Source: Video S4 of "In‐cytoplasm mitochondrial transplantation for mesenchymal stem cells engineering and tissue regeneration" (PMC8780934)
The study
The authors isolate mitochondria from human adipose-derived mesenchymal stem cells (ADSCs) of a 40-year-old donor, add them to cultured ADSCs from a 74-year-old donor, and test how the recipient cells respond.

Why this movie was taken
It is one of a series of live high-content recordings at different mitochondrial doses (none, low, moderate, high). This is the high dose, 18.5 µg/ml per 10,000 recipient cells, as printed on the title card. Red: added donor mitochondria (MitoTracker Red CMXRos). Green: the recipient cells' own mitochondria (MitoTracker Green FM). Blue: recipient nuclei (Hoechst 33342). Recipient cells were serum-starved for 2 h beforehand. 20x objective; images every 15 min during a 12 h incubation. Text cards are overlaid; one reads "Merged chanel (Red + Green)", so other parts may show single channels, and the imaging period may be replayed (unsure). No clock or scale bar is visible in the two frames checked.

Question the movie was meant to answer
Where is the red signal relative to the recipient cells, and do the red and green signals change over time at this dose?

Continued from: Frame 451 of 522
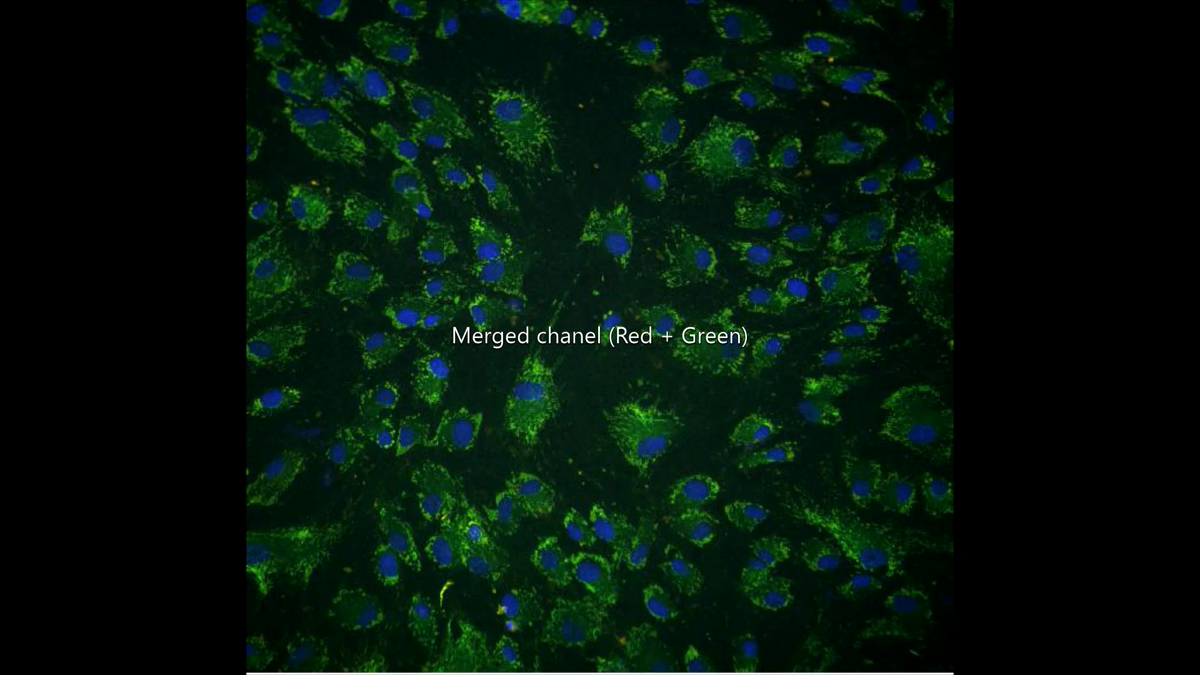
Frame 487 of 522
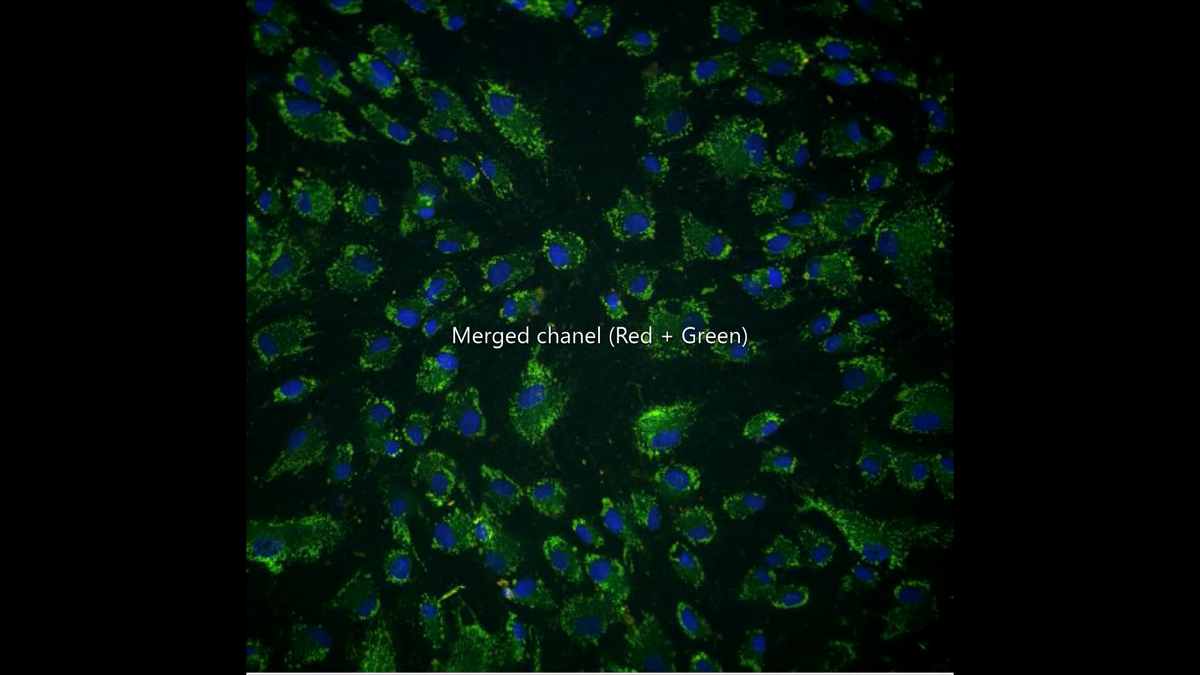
The old-donor stem cells keep crawling and remodelling, with their own mitochondria still dominant in the merge. The fan-shaped cell gradually draws in its spray, packing its mitochondria into a dense cap beside the nucleus. The pair with nearly touching nuclei separates, and one partner rounds off as it leaves, with granules ringing its nucleus, as expected if cell shape and cytoskeleton set mitochondrial position.

Host granules become more punctate in many cells as background falls. Recipients given no mitochondria change in the same way and by a similar amount, so mitochondrial fragmentation or network contraction under starvation or imaging is likelier than an effect of the dose. Donor label shows no sustained further gain, yet it remains matched to host granules one by one, with correlation near 0.8. It is therefore associated with the host network across the population, although matched label cannot tell mixed organelles from dye that has moved.

Near the centre, a small nucleus becomes compact and brighter in Hoechst, with a donor-positive speck over it, while its neighbour touches it and then moves off. Injury or early death is possible, but no breakup is seen. Clumps and the curved strand beside cells remain the most donor-rich structures, and these are probably debris or aggregates.

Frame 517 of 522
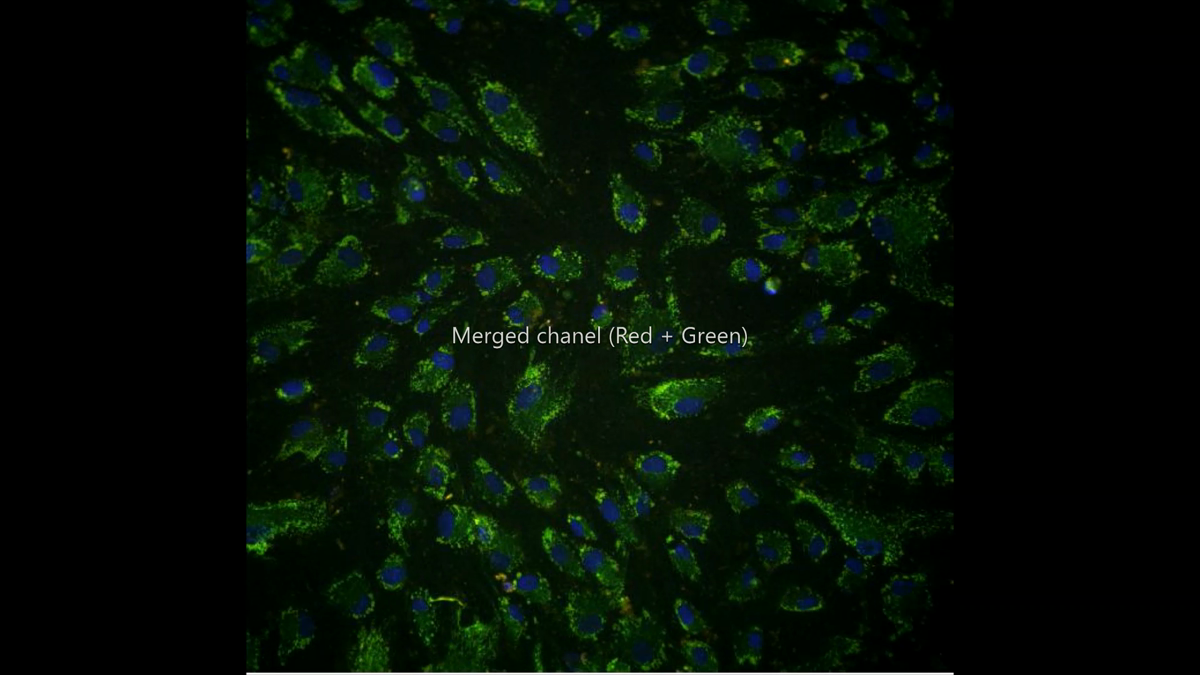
One recipient in a touching pair collapses abruptly at the end: its broad, dim nucleus becomes a small, very bright Hoechst body with host signal packed against it. This is the replay of the rounding seen in the host view, not a second event. Speed and compaction fit apoptosis, but mitotic rounding remains possible because the replay stops before any outcome.

The small cell near the centre keeps a compact nucleus and a crescent of host mitochondria. Its host signal weakens in the last images, but so does its healthy-looking neighbour's, and the donor signal over its nucleus does not rise steadily. It may be stressed, but nothing here shows it dying.

The formerly fan-shaped cell stretches sideways; its nucleus shifts toward one end and its mitochondria form an arc behind, as expected in polarised migration.

Host mitochondria still dominate the merge, and donor label persists on them in most cells: about 94% of donor granules within cells lie on host granules, against about 40-45% by chance, while a small fraction sits in specks and debris between cells. Donor label looks stronger relative to host in the last image, but background rises and Hoechst dims there too, so only the gain already present by mid-incubation is secure. Fusion with the host network is still not shown, because dye transfer gives the same overlap.

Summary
Old-donor stem cells can bind or engulf isolated mitochondria, then carry them along microtubules, degrade them or add them to their own network. The movie shows the same 24 images of the 12 h three times: donor label with nuclei (frames 91-229), host mitochondria (235-373) and the merge (379-517). There is no clock; if the images span 12 h evenly, they are about 30 min apart.

Donor label starts as a faint haze with a few bright, donor-rich clumps, and by about 3 h lies as granules around nuclei in nearly every cell. These granules match host mitochondria closely. Host signal itself becomes more granular without a clear change in amount; it dips at about 2.5 h and recovers by 3.5 h, too uniformly and reversibly to indicate mitochondrial loss.

The cells crawl throughout, slowing by about 60%. One retracts its tail by about 4 h, fans out by about 6-7 h and polarises by about 10 h, its mitochondria following its shape. One recipient divides at about 4-5 h, passing both labels to its daughters, and another collapses or rounds up near the end. Most nuclei stay intact.

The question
The movie answers much of it. More than 80% of donor granules lie over cells, mainly around nuclei, and about 94% of those in cells sit on host granules, against about 45% by chance; a small fraction lies in specks and debris between cells. Donor signal around nuclei roughly doubles relative to host in the first 2-3 h, then fluctuates without a clear further rise; part of the early rise may be focus. Granule-by-granule correlation with host climbs from about 0.3 to 0.8. Recipients given no mitochondria show no such donor-channel granules, so host-dye bleed-through does not explain them, and late correlation increases with dose (about 0, 0.4, 0.6 and 0.8). Whether whole mitochondria or only dye reached the host network cannot be told at 20x.

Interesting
Donor label copies the host network almost granule for granule, including the arc in the same migrating cell (229, 373, 517) and the ring in the dividing cell (145, 289, 433). Organelle mixing could do this, but MitoTracker Red can also pass to recipient cells without mitochondria [PMC10917768, PMC13030966]. I am sure of the match, not the cause. Use genetically tagged donor mitochondria, donor-specific mtDNA and a dye-only supernatant control.

Recipients contract, slow down and show more punctate mitochondria by the end (235 versus 373): host-covered area falls from about 30% to 21%. Recipients without added mitochondria do the same (34% to 24%), so starvation or imaging stress is likelier than dose. Compare fed cells and cells imaged only at the ends, with a membrane marker and 60x imaging.

A condensed Hoechst fragment already carrying donor label reaches the central cell's nucleus and shrinks to a donor-positive dot (97-181, 415). Recipients may engulf dying-cell debris and gain donor dye that way. The arrival is clear, but engulfment is uncertain. Test with confocal z-stacks, a LAMP1 marker and an engulfment inhibitor.

